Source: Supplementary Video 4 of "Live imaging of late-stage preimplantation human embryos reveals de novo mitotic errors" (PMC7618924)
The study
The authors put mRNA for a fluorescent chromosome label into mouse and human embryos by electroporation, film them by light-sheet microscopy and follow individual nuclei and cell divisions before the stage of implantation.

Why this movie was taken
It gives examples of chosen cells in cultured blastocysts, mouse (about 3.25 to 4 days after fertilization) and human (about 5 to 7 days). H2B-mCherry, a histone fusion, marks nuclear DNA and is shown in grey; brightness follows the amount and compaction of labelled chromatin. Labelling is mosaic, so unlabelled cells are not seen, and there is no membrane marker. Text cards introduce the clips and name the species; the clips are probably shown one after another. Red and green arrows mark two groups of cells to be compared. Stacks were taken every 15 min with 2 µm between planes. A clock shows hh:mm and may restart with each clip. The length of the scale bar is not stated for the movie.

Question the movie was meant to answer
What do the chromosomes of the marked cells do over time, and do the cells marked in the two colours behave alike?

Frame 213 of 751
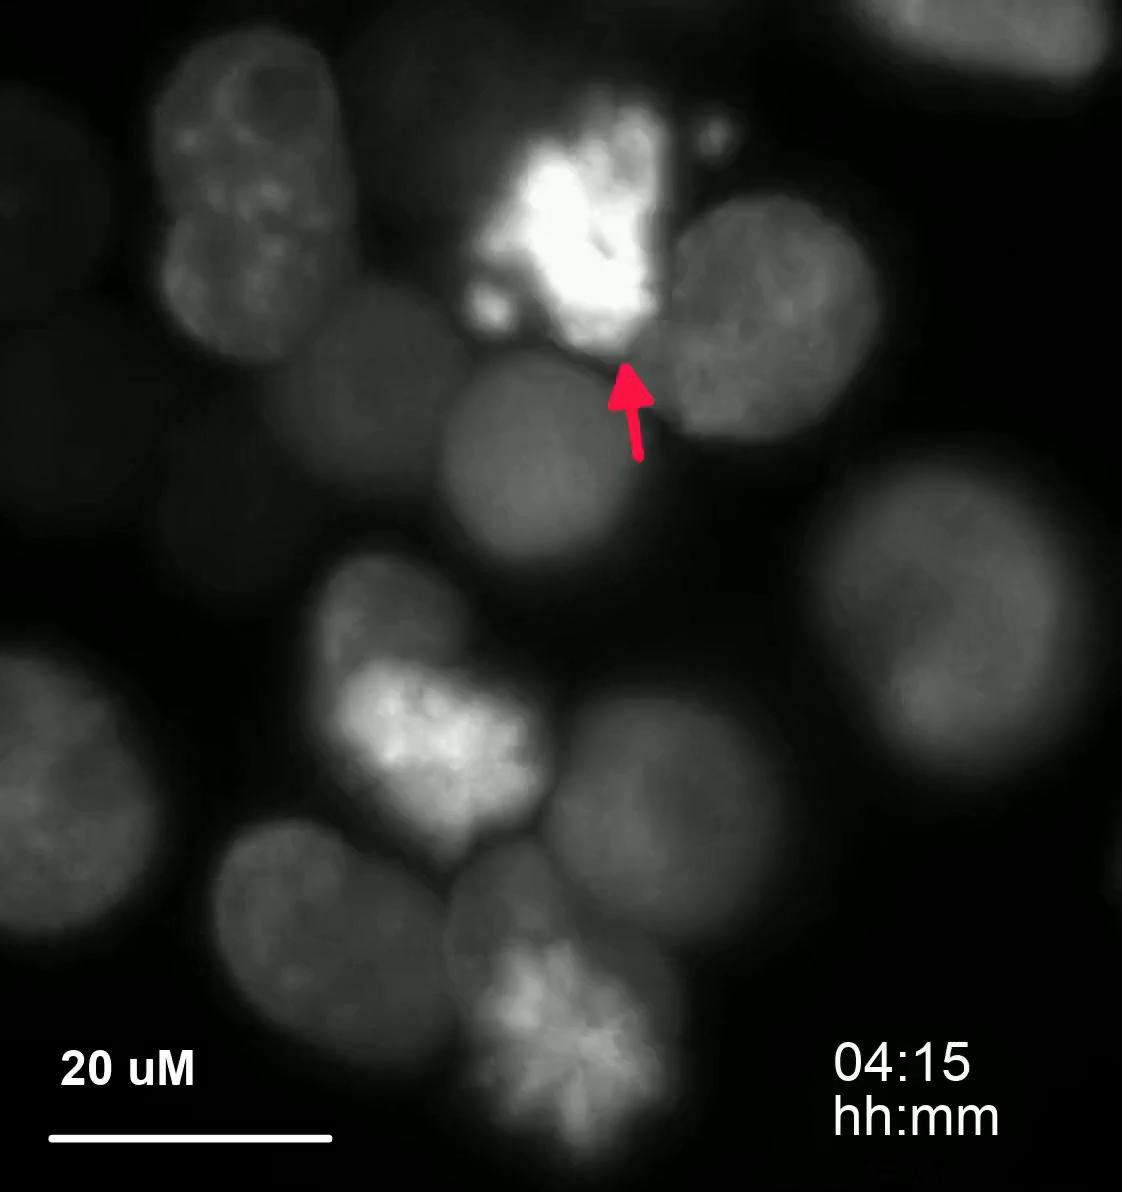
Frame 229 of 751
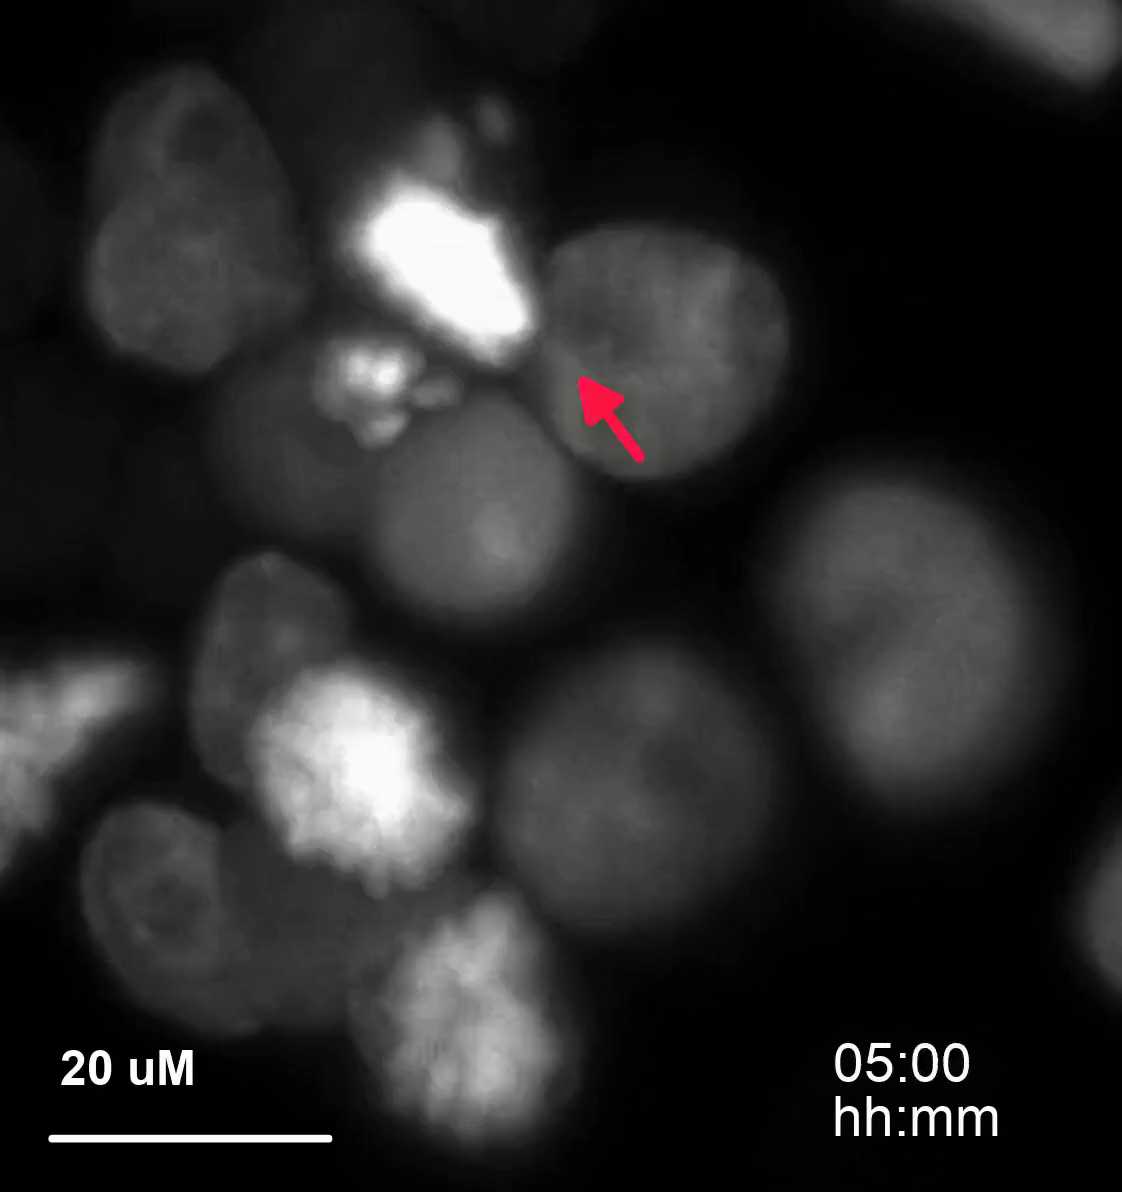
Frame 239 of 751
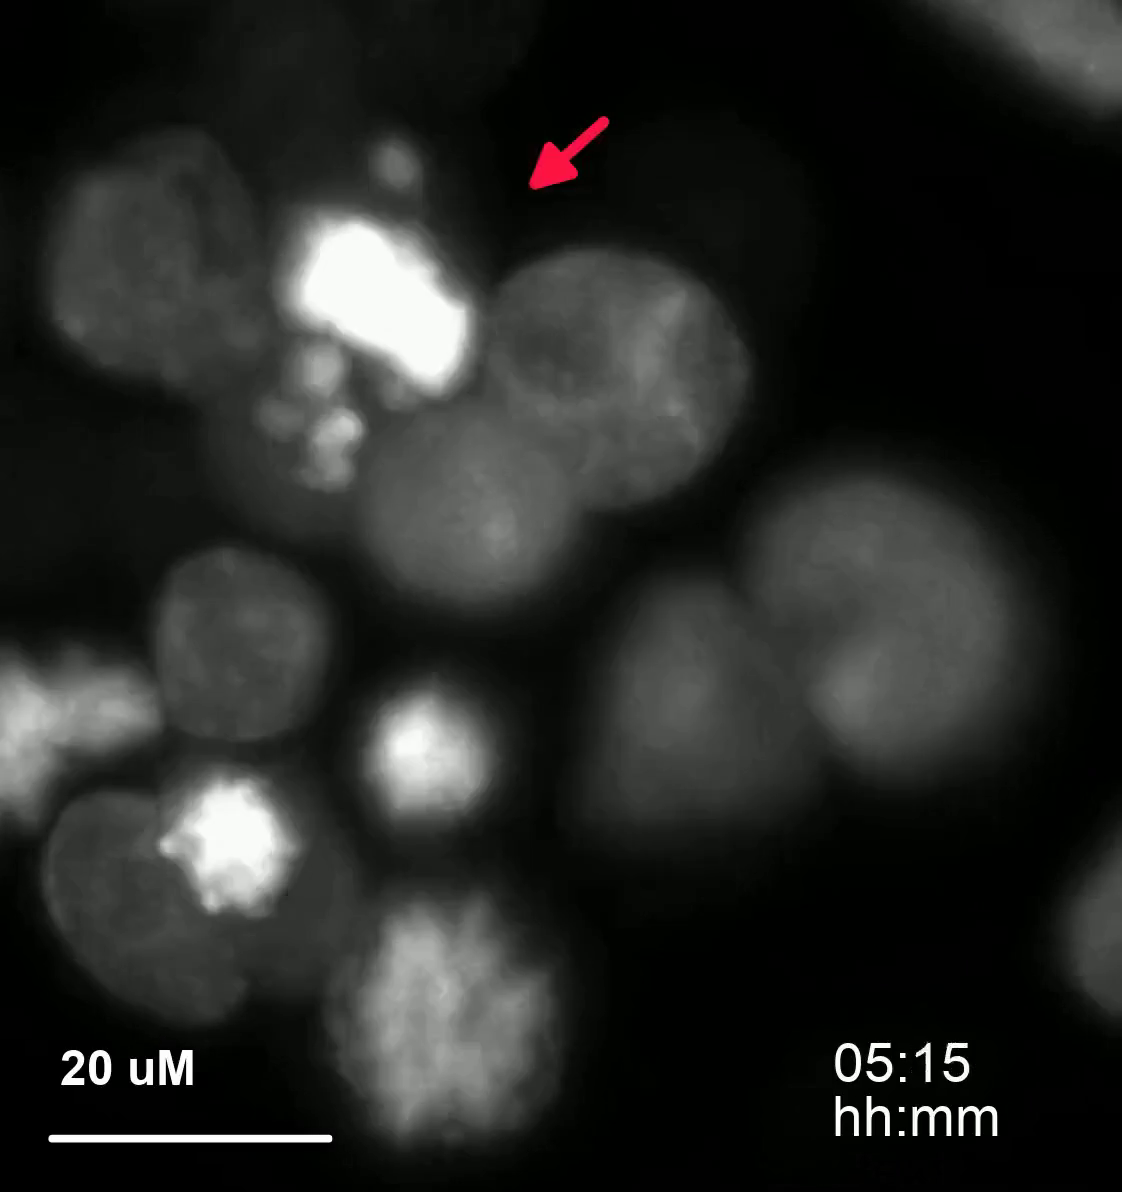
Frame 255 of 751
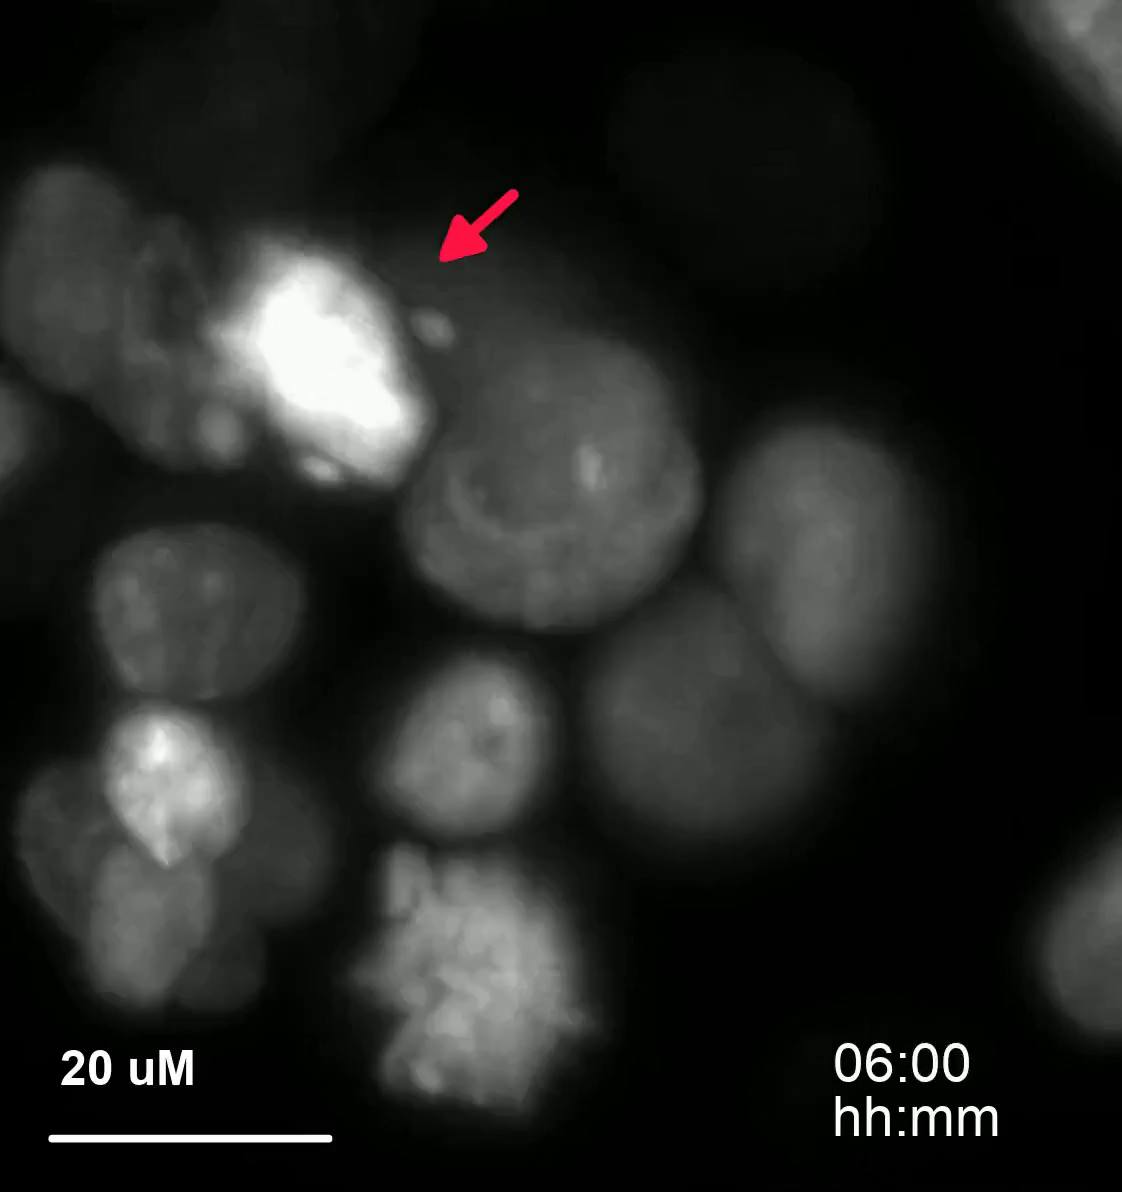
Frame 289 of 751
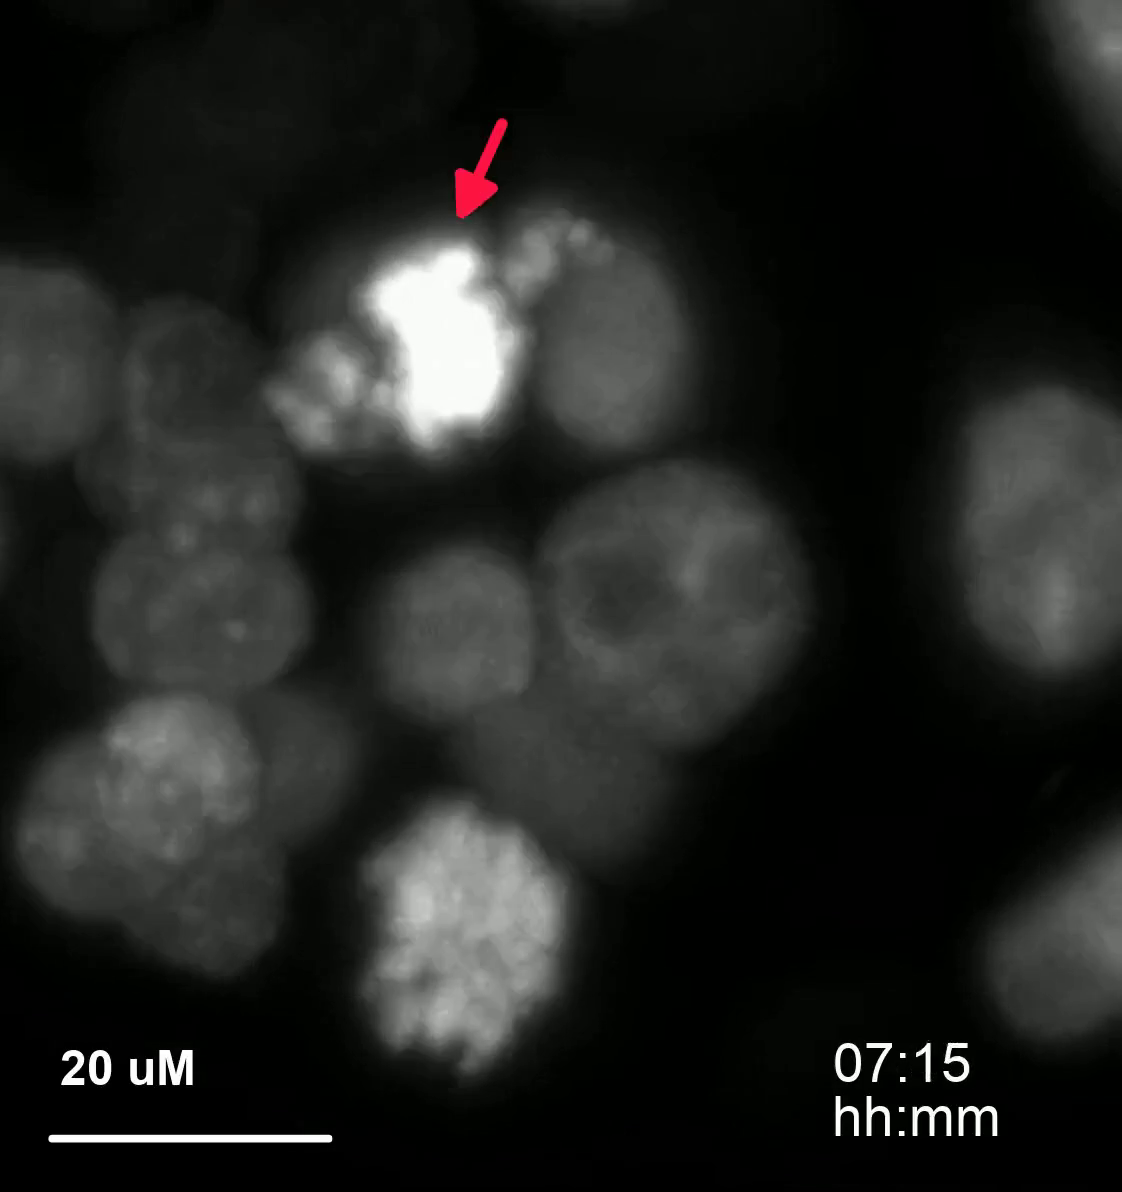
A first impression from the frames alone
Two arrested mouse cells leave mitosis almost together although they entered about four hours apart. Seen: the red-marked cell is condensed from about 00:00 and the rosette neighbour from about 04:00. Both are still brightly condensed in the 09:00 image (frame 341), and both are paler, rounded nuclei by frame 359 (09:45). Established: in other cells, slippage time depends on slow cyclin B loss in each cell, so entries four hours apart should not give one exit time. Inference: a shared trigger may have released both. The tissue-wide nuclear crowding near 08:00 and the re-spreading by 09:00 (probable blastocoel collapse and re-expansion) come just before and are one candidate; a temperature or culture change is another. Coincidence between two cells is quite possible, and tracking of the rosette cell is weak across the rearrangement.

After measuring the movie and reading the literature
Two cells leaving division together: probably coincidence
In one mouse embryo, two of four followed dividing cells lose their condensed chromosomes in the same 15-minute image step, but one of the two was hidden in a pair of overlapping cells, so its start time is unknown and a shared trigger is untested.

The tests that would show a trigger (3D tracking, many embryos, induced collapse) cannot be run on this clip. What can be counted is that two of four followed mitotic exits, in one embryo, share an image step.

That joint exit is in the pixels. The red-marked cell and a bright cell near the lower margin are condensed at frames 341-347, and paler and rounder in the next image, 349-357. Ordinary nuclei dim only from 69 to 65 grey levels in that step. Labelled nuclei cover 38% of the field at image 24, 47% at images 27-29 and 36% at image 32: crowding, then spreading.

The lower cell's history does not stand. At frames 247-254 a second nucleus in prophase lies behind the rosette. The object then brightens from at most 2.8 to 4.5 million grey units. At frame 307 two compact plates flank a remaining rosette. The simplest reading is two overlapping mitotic cells, one of which divided. The survivor may have entered at clock 04:00 or around 05:30-06:00. The clock is unsafe too: 45 steps against 35 new images, so intervals are probably about a quarter too long.

Nor is the lower cell's exit clearly slippage. Its later nucleus holds 0.42 of the previous signal, as one daughter would, but the measure varies more than threefold earlier and the cell lies at the crop edge.

Long mitoses are common here. The middle cell stays condensed at least 4.25 h and then divides normally, against a published mean near 50 min. If the survivor is the first rosette, its duration was similar, which needs no outside signal. Exits fall at images 18, 26 and 31.

Some measurements go against me. The shared step is the one of steepest spreading, and the image-26 division falls as crowding begins, so three of four exits lie in the collapse window. In Video 1 a lower-margin cell, mitotic at least 3 h, exits alone. It may have passed through one contraction (351 to 297 px) still mitotic, but its exit falls with a smaller one. That test is ambiguous.

The paper reports slippage in 3 of 255 mouse divisions and, separately, collapse cycles; the passages read do not connect them. Its figure images could not be opened. My searches found no report linking collapse to mitotic exit. Known work explains slippage by checkpoint weakening in each cell, and strong light can prolong mitosis.

Verdict: a real shared step for two of four cells, built on a mis-tracked partner. A trigger is untested; I give it about 6%.

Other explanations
1. Collapse or re-spreading releases arrested cells (about 7%). FOR: three of four exits lie in images 26-31 and two in the step of steepest spreading. AGAINST: the middle cell left at image 18 with no crowding; the image-26 cell left before the peak; the red cell stayed mitotic through the crowding itself. Video 1, mixed: vertical extent of labelled nuclei falls 351 -> 297 px at frames 114-116 while a lower cell is mitotic, and if it is the same cell it stays mitotic ~13 more images; but its exit at 129-130 coincides with a smaller fall, 385 -> 352 px, which the cell itself partly causes.
2. Reverse order: mitotic cells in the epithelium cause the leak and collapse, and exit allows re-expansion (about 5%). Recalled idea, not found in my searches; untested.
3. Shared temperature, instrument or light change (about 5%). FOR: high light prolongs mitosis in cultured human cells (PMC10620154). AGAINST: an upper-right nucleus enters mitosis at frame 359, so no field-wide block on entry. No stage log.
4. Tracking error: the lower cell at 341 is not the surviving rosette (about 15%, overlapping the above). Nuclei move ~10 µm per image here and there is no z information.
5. The lower cell divides normally with one daughter hidden. FOR: 0.42 signal ratio. AGAINST: no sister seen, though it may lie outside the crop; noisy signal. Not separable from slippage.

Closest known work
Nearest: PMC7618924 (source, opened): same clip; reports the red cell's slippage and, separately, collapse cycles. What is left as new is only an unexplained coincidence of two exits in one embryo.
PMC7098889 (opened, passages): drug-arrested HeLa cells slip as the checkpoint weakens and cyclin B1 is degraded. Same: slippage after long arrest, cell by cell. Differs: no tissue, no paired exit.
PMC2946930 (opened, passages): blocking transcription or translation shortens arrest through cyclin B1. Same: an outside change can release many arrested cells. Differs: drugs, cell lines.
PMC3123354 (opened, passages): the checkpoint works in mouse preimplantation embryos; nocodazole raises mitotic figures in blastocysts. Differs: no exit timing between neighbours.
PMC10620154 (opened, passages): strong light prolongs mitosis in human cells. Differs: no embryos, no paired exit.
PMC6912163 (abstract only): lumen expansion affects lineage choice in mouse blastocysts; not mitotic exit.
No paper linking collapse to mitotic exit turned up.

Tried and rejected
Reading the overlay clock as true time: rejected, it runs out of step with the images.
Treating the lower rosette as one cell: rejected by the prophase nucleus at frame 251, the rise in signal and the plates at 307. A single cell splitting in three with a middle mass left behind is not strictly excluded; overlap is simpler.
Deciding which cell divided at 307 from intensity: not possible (centre 2,540, plates 3,166, first rosette up to 2,826; thresholded, depth-dependent).
Calling the lower exit a division from its halved signal: rejected as proof, the measure swings more than threefold earlier.
Display change as the cause of paling: rejected as sufficient. Median interphase grey does fall in the same step, but only 69 -> 65 (range 63-71 over images 25-34), far less than the cells' change.

